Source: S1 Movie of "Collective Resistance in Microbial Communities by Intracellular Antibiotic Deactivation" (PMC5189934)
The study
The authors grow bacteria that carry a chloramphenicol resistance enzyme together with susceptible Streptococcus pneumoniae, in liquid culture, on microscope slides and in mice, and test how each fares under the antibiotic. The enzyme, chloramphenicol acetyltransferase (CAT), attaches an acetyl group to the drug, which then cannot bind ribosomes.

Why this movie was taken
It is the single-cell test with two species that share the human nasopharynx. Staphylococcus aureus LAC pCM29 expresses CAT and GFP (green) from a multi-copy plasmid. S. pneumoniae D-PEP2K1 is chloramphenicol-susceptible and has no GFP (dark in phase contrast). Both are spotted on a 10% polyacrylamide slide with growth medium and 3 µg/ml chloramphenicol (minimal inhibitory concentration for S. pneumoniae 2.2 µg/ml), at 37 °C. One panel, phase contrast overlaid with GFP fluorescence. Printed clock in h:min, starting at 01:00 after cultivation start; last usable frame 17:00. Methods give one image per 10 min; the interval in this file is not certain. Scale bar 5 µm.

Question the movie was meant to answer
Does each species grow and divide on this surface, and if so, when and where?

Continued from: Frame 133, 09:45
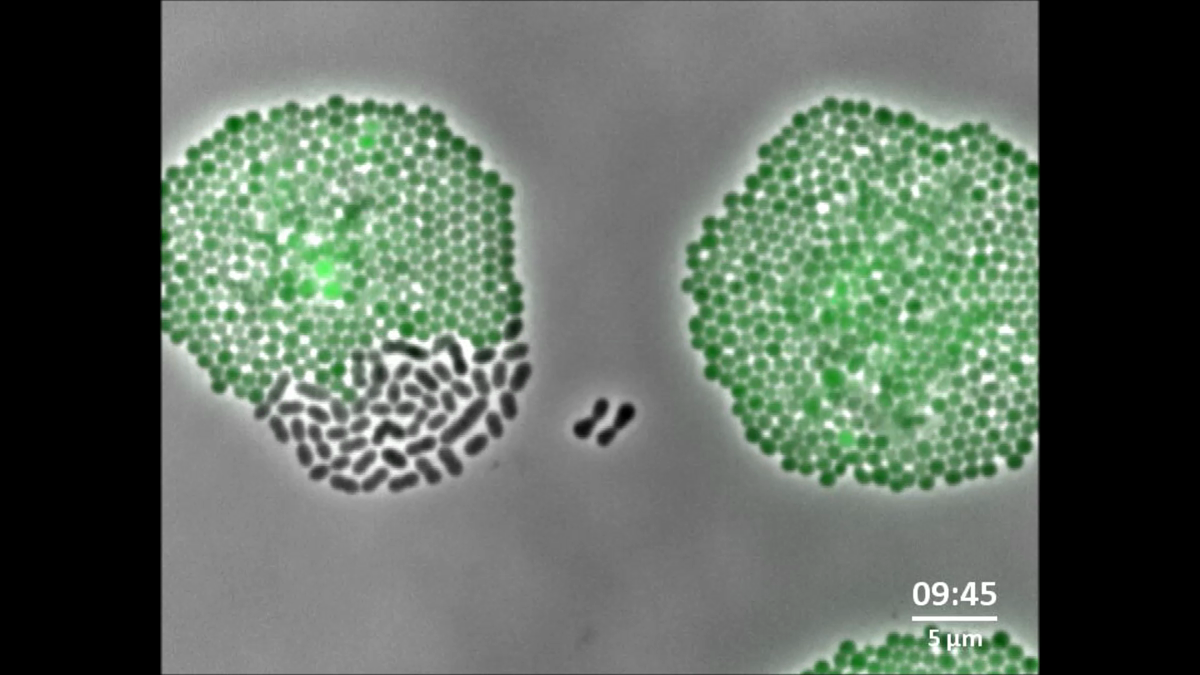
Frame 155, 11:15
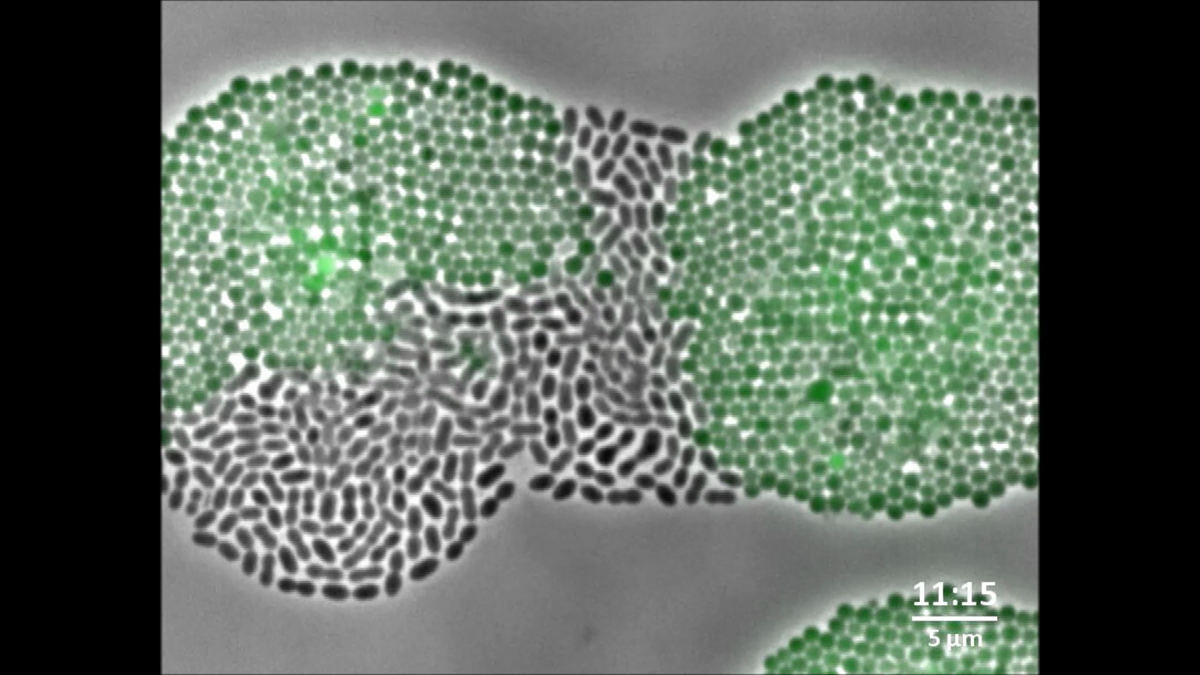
The rescued pneumococci now dominate the growth, rising from about 55-60 to roughly 250-300 cells in 90 minutes. Their doubling time stays near 40 minutes, so drug around them is probably no longer limiting translation. Visible *S. aureus* area grows only about 1.2-1.3-fold.

The advancing pneumococci reach the two arrested diplococci by 10:00, touch the right-hand colony by 10:30, and then extend a further 9 µm or so up the gap between colonies by 11:15. Division supplies the push, the staphylococcal walls probably channel it, and capillary forces in the liquid film may help.

The two distant diplococci still have not divided by 11:15, though dividing relatives surround them. Each keeps its dumbbell shape, with one end broad and very dark and the other slender. Residual drug there, which I offered at 09:45, therefore becomes unlikely. Their lopsided swelling fits cells that resumed making mass but could not complete division, perhaps because of damage during the block; a very slow recovery is not excluded.

A few GFP-positive *S. aureus* cells are now isolated among pneumococci. Cells blur and overlap along the interface, suggesting that crowding is forcing some out of the single layer.

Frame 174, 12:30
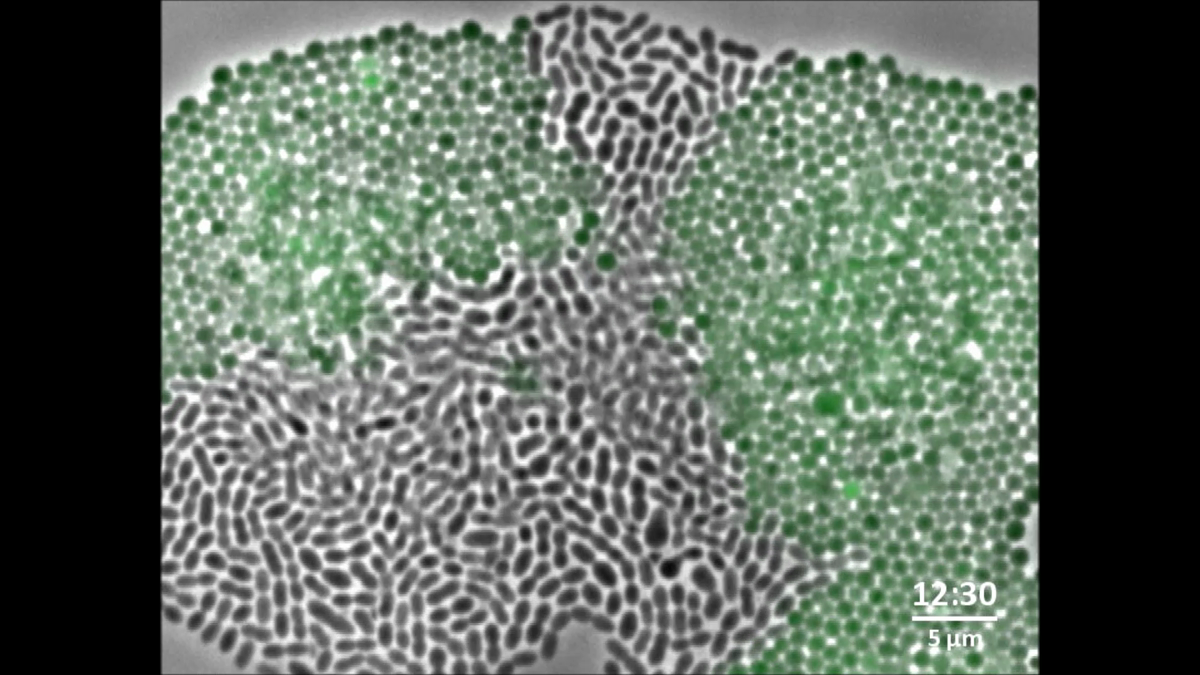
The rescued pneumococci keep growing through 12:30 without visible inhibition by the drug, but their spread slows. Their visible area rises about 1.8-fold in 75 minutes, short of the earlier 40-minute doubling, and most of that comes before 12:00. Part of the shortfall is cells leaving the field or stacking, since they blur and overlap inside the mass and along *S. aureus*; nutrient depletion may add to it.

Cells take the paths of least resistance. Pneumococci advance about 6 µm at the upper end of the gap, fanning out at its mouth while the neck stays narrow. The right-hand and lower *S. aureus* colonies meet between 11:30 and 11:45, with a pneumococcal wedge between them. This closure is faster than their recent spread, so capillary pull probably helps. *S. aureus* gains little visible area, and an isolated GFP-positive cell in the neck shows no division.

The two arrested diplococci now differ. One keeps its form to 12:30, a rounded, very dark cell with a slender partner, and remains undivided as neighbours carry it along. The other comes apart between 11:15 and 11:30: its broad half pales, and a gap with shreds of debris appears beside the first by 11:45, so part of it probably lysed. A broad, constricted cell nearby may be its surviving half, but I cannot follow it with certainty. Close to them a different pneumococcus, from the growing mass, swells into a large pear shape, probably with impaired division.

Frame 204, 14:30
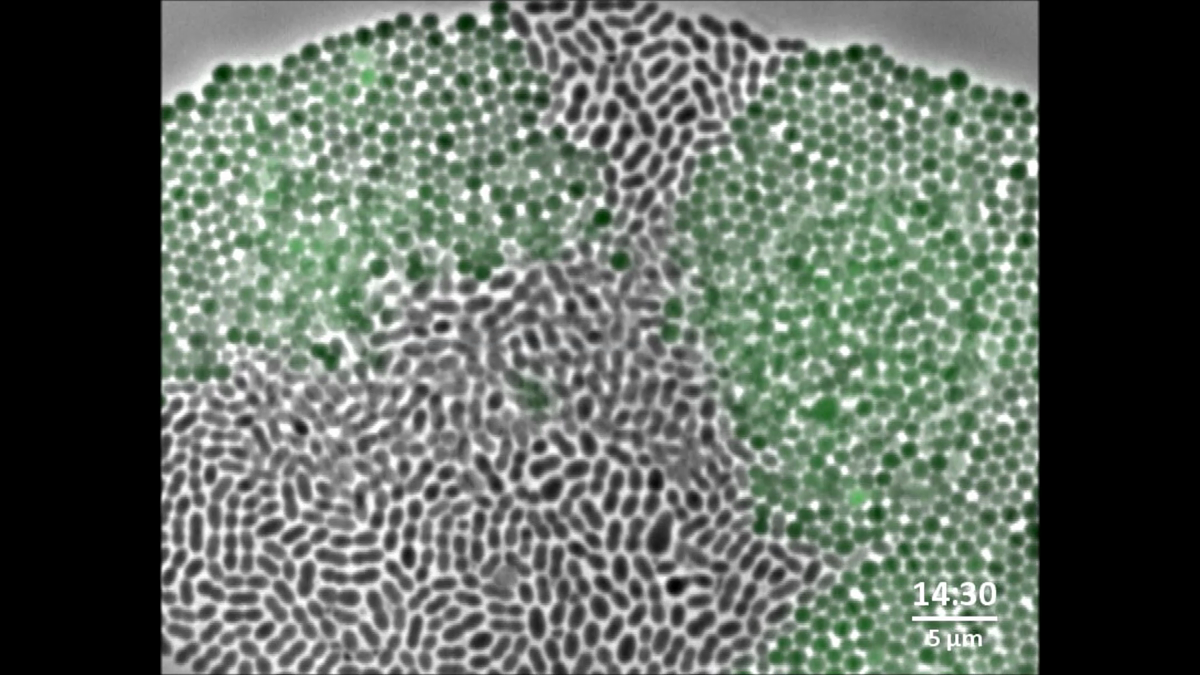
Both species are nearing growth arrest. Pneumococci still rearrange between 12:30 and 13:00, filling much of their remaining notch, but from 13:30 to 14:00 most can be matched cell for cell with little displacement. The notch closes by 14:30, so slow growth or settling continues. Many pneumococci now look shorter, as if finishing divisions without regrowing, although sharper focus may exaggerate this.

The free edges of both upper *S. aureus* colonies barely move in two hours. Because the CAT-bearing species stalls too, returning drug inhibition is unlikely; exhausted nutrients or accumulated acid fit better. Pneumococcal hydrogen peroxide can kill *S. aureus* in other settings, and contact-dependent killing that needs no peroxide is also known (PMC5037180), but most staphylococci here keep their shape and GFP.

The neck widens by only about 1 µm, so pneumococci exert little further push. The isolated *S. aureus* cell there remains undivided. The surviving arrested diplococcus keeps its rounded dark cell and slender partner without dividing, and the pear-shaped pneumococcus beside it stays similar in size. A broad pneumococcus close by shrinks and disappears between 13:15 and 14:00, and one pale, rounded patch may be another lysed cell, but widespread autolysis is not visible.

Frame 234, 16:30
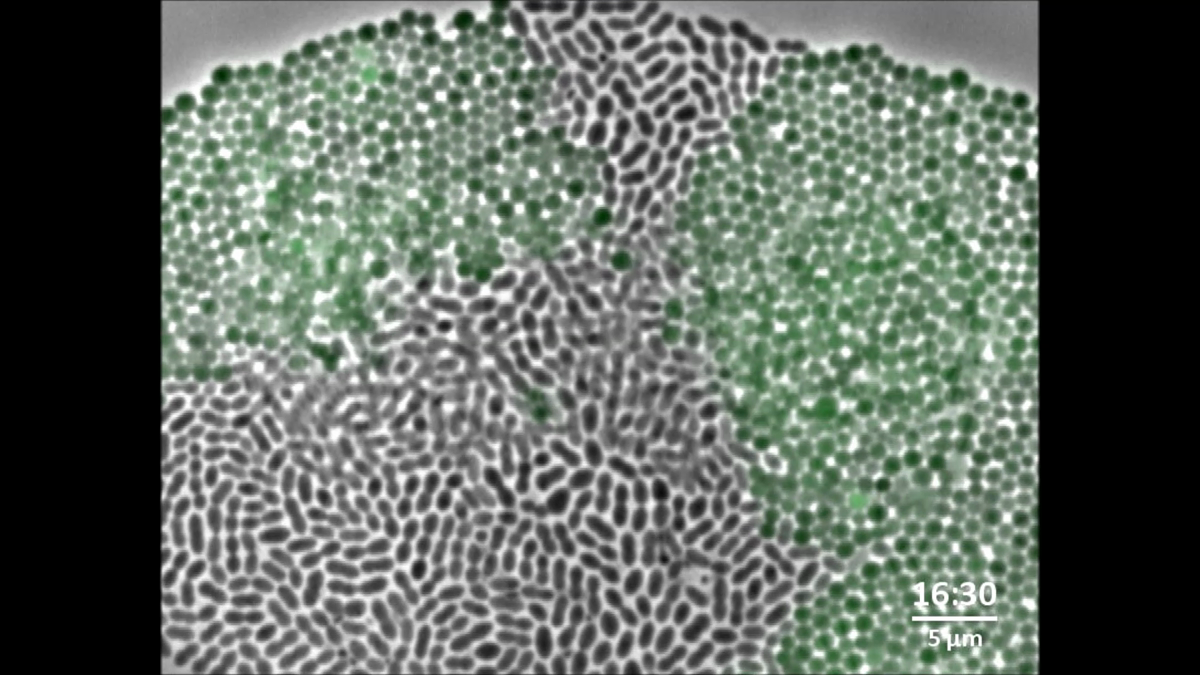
Growth is close to a standstill in both species, and a few pneumococci now die. The free edges of both upper *S. aureus* colonies barely move in two hours, and the isolated GFP-positive cell in the neck remains undivided. Most pneumococci shift slightly between 15:00 and 15:30, then can be matched almost cell for cell through 16:30.

The last intact arrested diplococcus is lost in two steps. Its rounded, very dark cell disappears between 14:45 and 15:00, and its slender partner turns pale between 16:00 and 16:15 and is gone by 16:30, leaving a speck of debris. These founder cells swelled after the drug block without dividing and then lysed, even though their relatives had recovered around them. The pear-shaped pneumococcus nearby vanishes between 15:00 and 15:15, leaving only small dark remnants, and neighbours occupy much of its space. The resulting slack may explain part of the brief rearrangement.

Stationary-phase pneumococci are known to lyse through the wall amidase LytA, but here most stay intact and phase-dark, so defective walls in individual cells fit as well. Pneumococci kept alone under the drug also lose an occasional cell in these late hours (S2 Movie), so neither *S. aureus* nor crowding is required.

A few *S. aureus* cells bordering the pneumococci are pale rings, perhaps emptied envelopes. Their rarity argues against widespread killing by pneumococcal peroxide.

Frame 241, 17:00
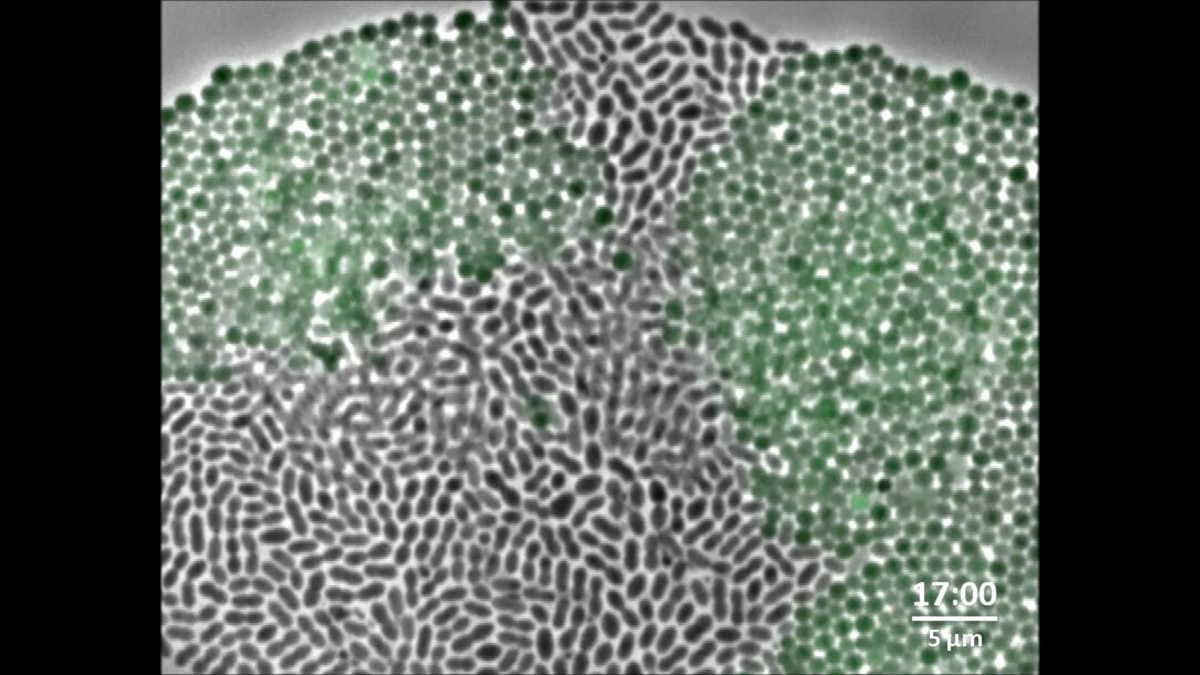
Individual pneumococci keep lysing as both species sit in near-complete growth arrest. An oblong pneumococcus in the central cluster is dense and dark at 16:30, a pale ghost at 16:45, and gone by 17:00, when neighbours have shifted into its space. A ghost that briefly keeps a cell-sized outline points to cytoplasm leaking out before the envelope collapses, strengthening the case for lysis over cells merely moving or losing focus. A second, unusually dark cell farther down disappears by 16:45, and small dark fragments to the right of the cluster suggest a third loss. LytA or locally defective walls remain plausible causes; most pneumococci stay intact.

The outer *S. aureus* edges hold still, and the isolated GFP-positive cell remains undivided. Overall, *S. aureus* grew first, then pneumococci beside it recovered and overgrew the space between colonies. That order fits drug removal by CAT, but this movie neither measures chloramphenicol nor includes a CAT-free control.

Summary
*S. aureus* makes CAT, which inactivates chloramphenicol that enters the cell, so its ribosomes keep working and each growing colony can act as a drug sink. From two pairs at 01:00, it divided with a doubling time of about 40-45 minutes early on, reaching about 35-40 and 60 cells by 04:30, then spread more slowly. *S. pneumoniae* lengthened by about a third before 02:45 and then nearly stopped, as expected when translation is blocked. From about 05:00 the group beside the left-hand colony lengthened again, slowly at first, and it had divided by 08:00. It then doubled about every 40 minutes, reaching roughly 250-300 cells by 11:15, and spread up the gap between the staphylococcal colonies. The distant group swelled and darkened without a clear division; one diplococcus broke up at 11:15-11:45 and the other lysed between 14:45 and 16:30. Both species slowed from about 12:00 and were nearly static by 14:30-17:00, probably from nutrient exhaustion or acid, while a few pneumococci lysed. Detoxification by CAT fits this order, but the movie does not measure the drug.

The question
Both species grow and divide, but at different times. *S. aureus* divides from the first hours, as colonies at 04:30 and 08:15 show. *S. pneumoniae* completes no division through 07:15, lengthens gradually from about 05:00 and divides by 07:45-08:00 in the group touching *S. aureus*. It then fills the space below and between colonies, as seen at 12:30; by 17:00 both have nearly stopped. The movie answers when and where clearly for this field. The companion movie of pneumococci alone under the same drug supports it: eight small groups enlarge early, stop by about 05:00 and never resume growth by 17:00. It answers only partly whether proximity matters: there is one pneumococcal group at each distance, and the distant one did not clearly divide even when surrounded by growing relatives. CAT's causal role still needs a CAT-free *S. aureus* control.

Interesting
1. The two distant diplococci stayed undivided through 11:15, even after dividing relatives reached them at 10:00. They were not inert, since each swelled and darkened at one end from about 08:15. One then came apart, and the other lost its rounded cell at 14:45-15:00 and its partner at about 16:15. The swelling and losses are clear; whether part of the first survived is not. Damage to division during the drug block is a guess. Tagged division proteins and a drug washout, with many cells tracked, would test it.

2. Some *S. aureus* cells swelled: two gave way to small GFP-positive cells, whereas two others vanished, at 08:00-08:15 and 08:15-08:30. Division may be delayed, sometimes fatally, by uneven CAT levels or plasmid burden. I am fairly sure of the fates, unsure of the cause. Tagged CAT and FtsZ, with and without drug, would test it.

3. Scattered pneumococci became abnormally dark or swollen and disappeared, mostly from about 14:45, while most stayed intact. Two cells also disappear late in the pneumococcus-only movie, so neither *S. aureus* nor crowding is needed. LytA or local wall defects could cause the lysis. A *lytA* mutant with a membrane-impermeant DNA dye would distinguish them, and a drug-free pneumococcal culture would show whether earlier drug exposure contributes.

